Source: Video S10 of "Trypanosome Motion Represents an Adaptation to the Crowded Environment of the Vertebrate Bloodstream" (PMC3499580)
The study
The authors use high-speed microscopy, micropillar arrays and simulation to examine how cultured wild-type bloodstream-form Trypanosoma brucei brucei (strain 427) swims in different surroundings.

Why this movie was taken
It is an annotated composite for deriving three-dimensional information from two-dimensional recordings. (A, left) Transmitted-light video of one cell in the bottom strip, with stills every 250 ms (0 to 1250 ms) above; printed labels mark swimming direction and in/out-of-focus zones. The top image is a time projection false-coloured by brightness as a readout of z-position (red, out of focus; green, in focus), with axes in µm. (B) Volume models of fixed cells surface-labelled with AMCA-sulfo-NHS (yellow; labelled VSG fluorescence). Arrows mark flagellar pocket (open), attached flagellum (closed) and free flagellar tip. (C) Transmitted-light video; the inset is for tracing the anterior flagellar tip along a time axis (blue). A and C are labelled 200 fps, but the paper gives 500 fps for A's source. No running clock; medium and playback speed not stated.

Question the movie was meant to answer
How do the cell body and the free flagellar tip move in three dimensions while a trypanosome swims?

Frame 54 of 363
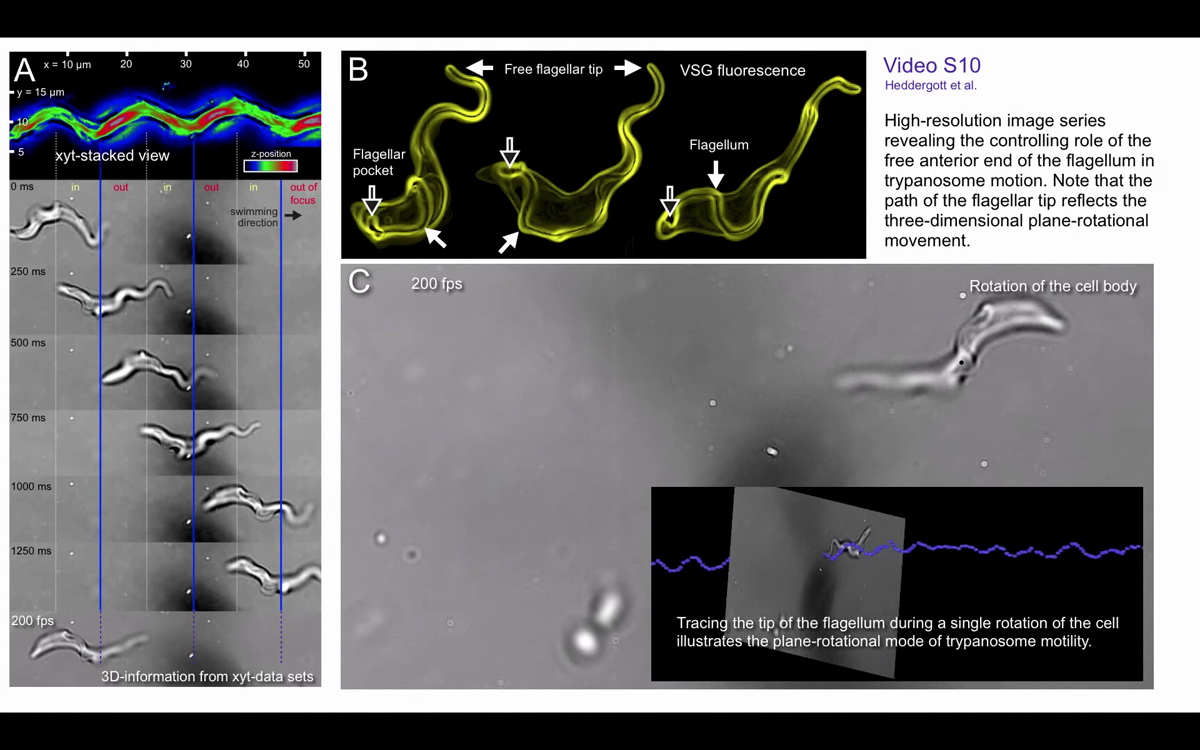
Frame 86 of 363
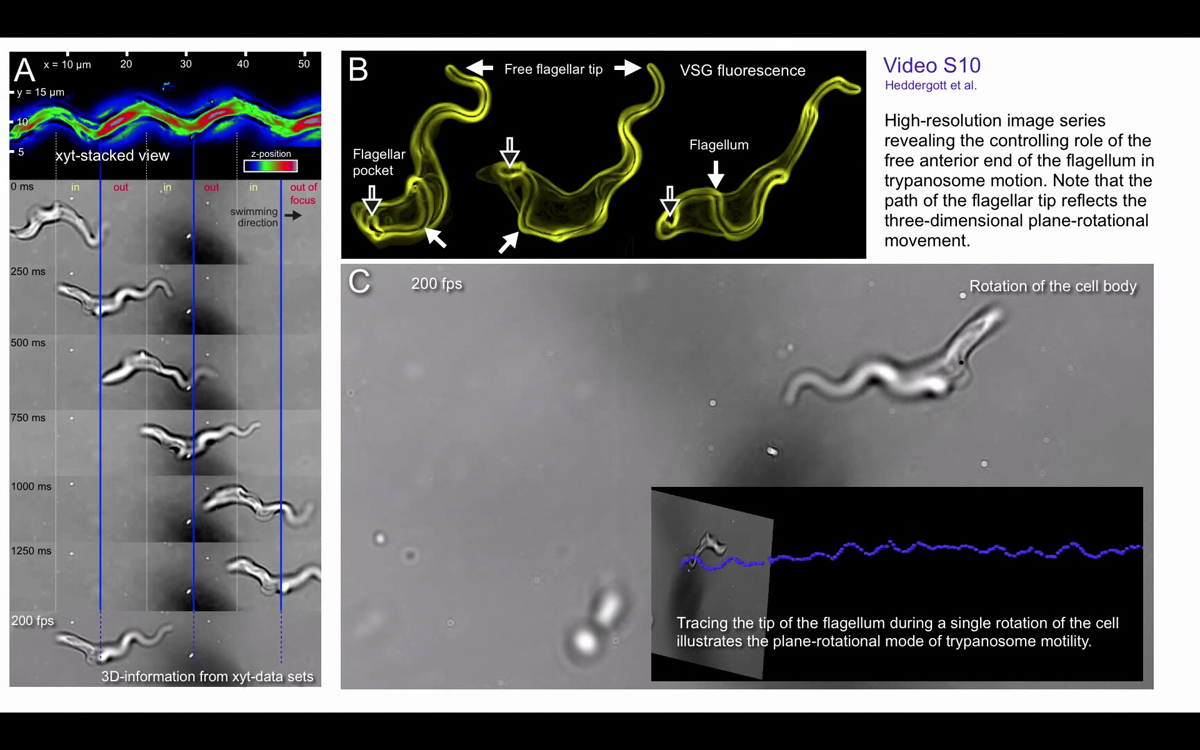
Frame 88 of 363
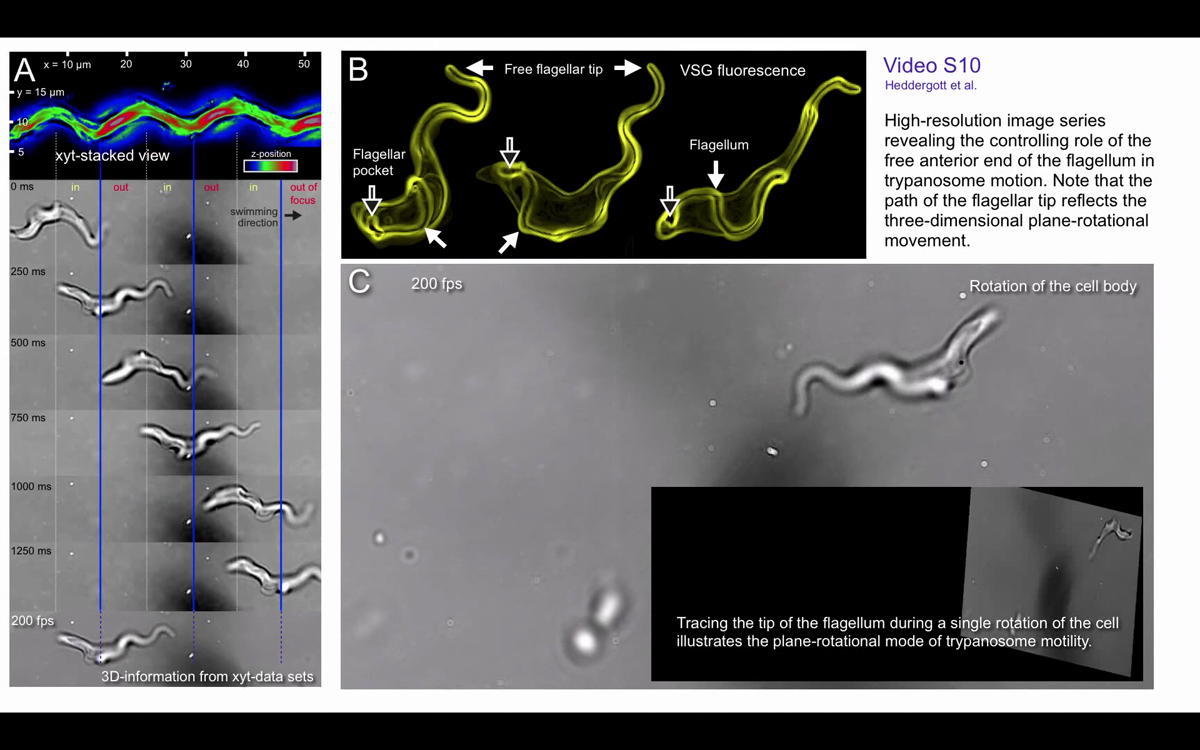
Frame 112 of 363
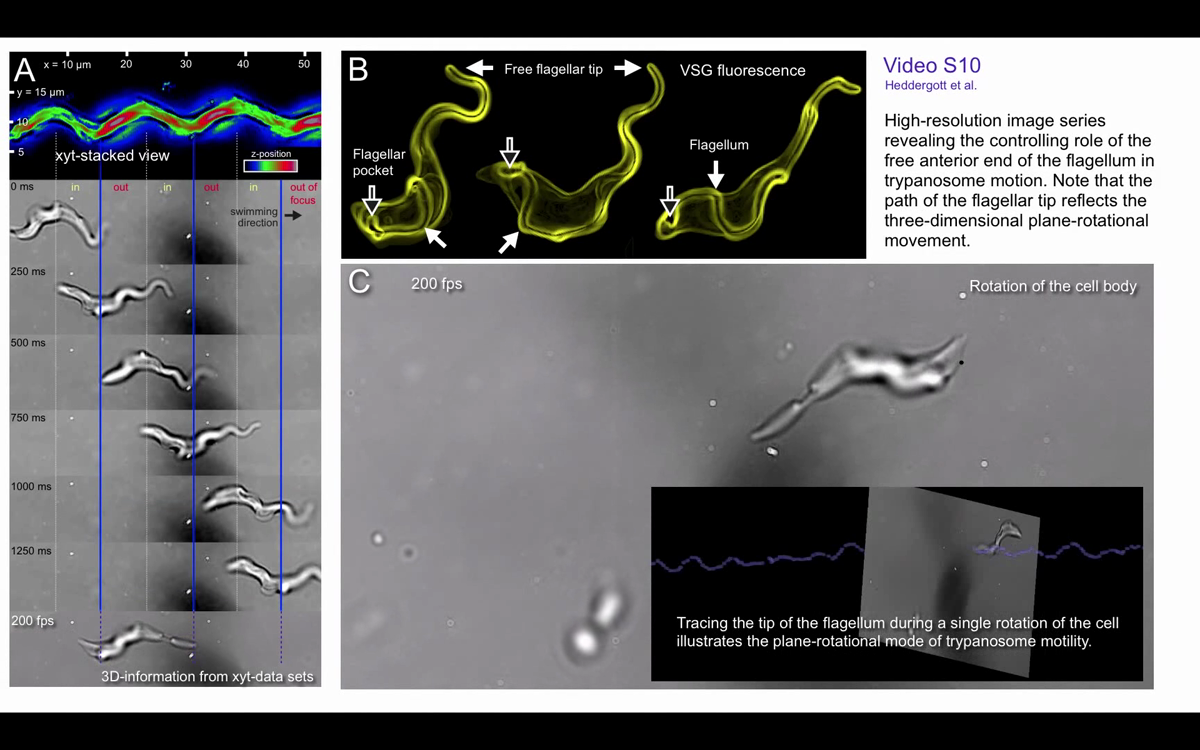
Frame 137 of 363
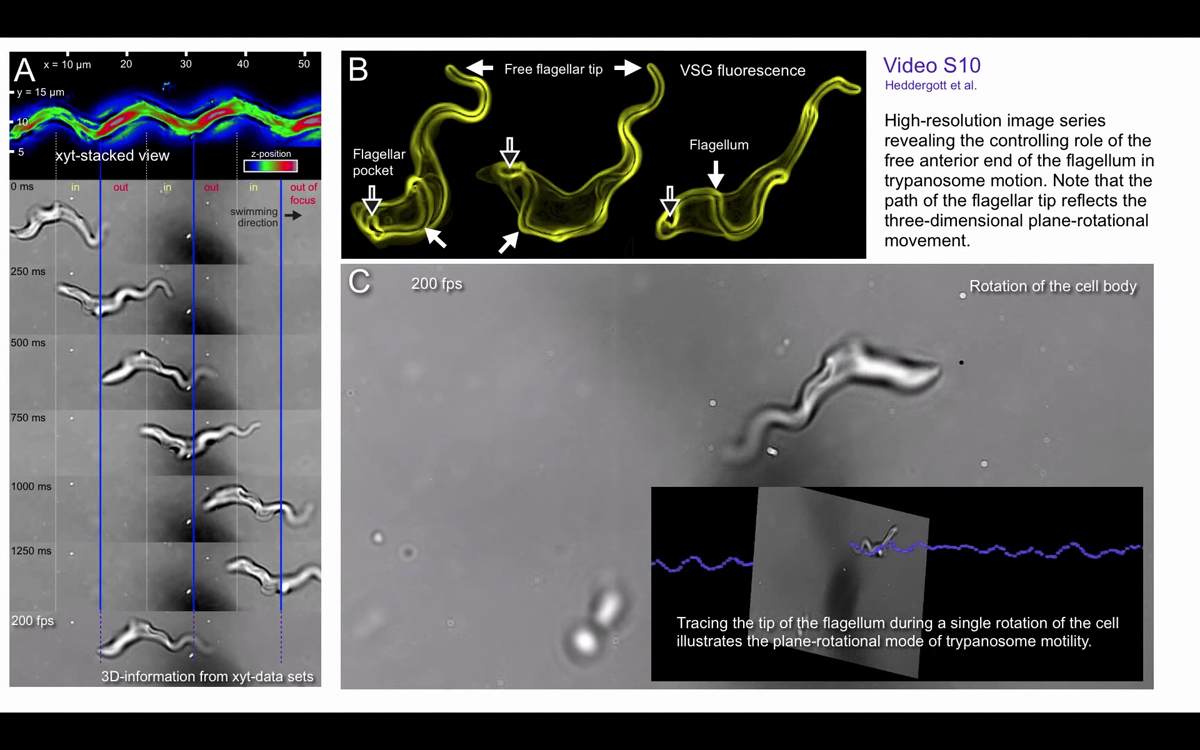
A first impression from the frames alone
Free-flagellum heading and focus change together once per turn, as expected for a helical offset rather than a flat beat centred on the roll axis. Seen: in the pale, blurred views (about 54, 164–177, 278) the free flagellum points nearly across the field. In the thin, sharp, beaded views (about 112, 227, 340) it points obliquely, very roughly 40 degrees away. These two headings lie on either side of the average swimming path. Focus tends to swap: the body shows surface lines when the flagellum is pale, and has a bright, featureless core when the flagellum is sharp. Inference: if the free flagellum only tilted like a cone, in-plane heading and tilt out of plane would peak a quarter-turn apart. On a helix, in-plane heading and depth position peak together, which is closer to what is seen. With a pitch near 15 µm and a heading swing near 20 degrees each way, the helix radius would be about 1 µm. Heading sign paired with depth sign also sets handedness, so the direction the notes left open could be recovered from this kind of recording.

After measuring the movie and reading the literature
Trypanosome's free flagellum swings once per body turn
In this one cell the leading flagellum points to one side while blurred and to the other while sharp, once per roll, as a corkscrew-shaped swimmer would; the paper already shows the corkscrew path for the same recording, and neither of two other cells clearly repeated the pairing of direction and blur.

The first reader saw a rolling trypanosome's free flagellum point one way when blurred and the other way when sharp, and took this as a helix instead of a cone or a flat centred beat.

Two things come first. The pairing of direction and focus held in one of three cells measured: it failed in S8A and was inconclusive in S4B. And the decisive test, a focus calibration on unmirrored raw video, cannot be run from these files, so depth sign and handedness stay untested.

For the movie itself the observation is confirmed. The front 60 pixels swing about 16 degrees each way with a 112-frame period, sharpness follows with one peak per turn, and body focus is opposite. Heading and sharpness differ by about 157-167 degrees, and this stays at 159-173 when the path direction, segment length or included turns change. A quarter-turn is excluded for this cell. Beats leave about half of the heading variance unexplained.

Two checks avoid the reader's assumptions. Heading against sideways position needs no focus information: a cone gives 0, a helix about a quarter-turn, and the cell gives -74 degrees. Also, the sideways phase winds along the body at 2.08 degrees per pixel, close to the 1.99 expected if each part follows the same track. Simulated cone, planar bend and centred beat do not reproduce this.

The interpretation is only partly supported. A flat beat on a helical centreline fits equally well, so the two are not alternatives. The free flagellum winds at half the body's rate, and heading and sideways swing give different radii (about 0.7 and 1.3-1.5 um), so it is not a simple helix. In S8A the heading-sideways phase is -31 degrees and heading-focus about 282, nearer to an outward tilt; its focus measure is poor, but the sideways test does not rely on it. S4B changes when either of its two turns is dropped. The once-per-turn swing itself appears in 3 of 3 cells. Panels A and C are one recording, mirrored, and count once.

The paper has already made the main point on this recording. Fig 3C colours the path by focus, with out-of-focus colour on rising limbs, and the S10 legend uses it to show a helical path; the text describes a flat tip beat on a corkscrew-like motion. Wheeler 2017 fitted roll phase along insect-stage cells and recovered a helical shape. What remains is the free flagellum's phase in a single cell and a hint of mixed tilt. Cause and mechanism were not tested.

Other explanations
1. Pure cone-like tilt: under 5% for S10C (predicts sharp-head 89, head-sideways 0; measured 157-161 and -74). Favoured over pure helix in S8A.
2. Rigid planar bent body rolling: under 5%. Predicts sideways phases of only 0 or 180 deg; smooth winding measured.
3. Flat beat exactly centred on the roll axis: under 2%. Simulated heading amplitude 0.1 deg against 16 measured.
4. Static shadow, debris or repeated frames: under 3%. The cycle recurs at three places along the track and survives dropping any turn.
5. Sharpness reports beat-plane orientation instead of depth: about 10% as a contributor in S10C (second-harmonic R2 0.04-0.06). In S8A the gradient metric is mainly second harmonic (0.30-0.34 against 0.03), so S8A's focus phase is weak evidence either way; its heading-sideways phase does not share this problem.
6. Helix plus outward tilt in the free flagellum: about 65% as the fuller description for these three cells. Against it: different optics and segmentations, and S4B is unstable when a turn is removed.

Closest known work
PMC5308837 (Wheeler 2017; opened) is nearest. Same: fits roll amplitude and phase plus a planar beat at 8 points along swimming T. brucei, infers height, compares it with defocus, and recovers a helical shape (n = 8 trypomastigotes). Different: insect-stage cells; in the passages read, no free-flagellum heading-focus phase. Left as new: only that phase in one bloodstream-form cell, and a possible tilt component.
PMC4288712 (2015; opened): simulation matched to bloodstream cells, chiral shape, helical trajectory; no phase test in the passages read.
PMC6737910 (2019; opened): multifocal 3D imaging; forward swimmers rotate with tip-to-base beat.
PMC3358310, PMC4752354, PMC12136433: abstracts only, related 3D motility or modelling.

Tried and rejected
First phase script failed on syntax, rerun as a check. First mirror test had a normalisation error (correlations above 1), redone in a check. First S8 crop cut off the flagellum, redone with a taller crop and text masked. Whole-segment brightness rejected as a depth cue (low R2). S4B as a second test of the pairing rejected as unstable: leaving out one of its two turns gave 285 or 64 deg. Absolute handedness not attempted: one panel is mirrored and the defocus sign is unknown. Video S7 (focal oscillation) was not opened; S5 was not measured.

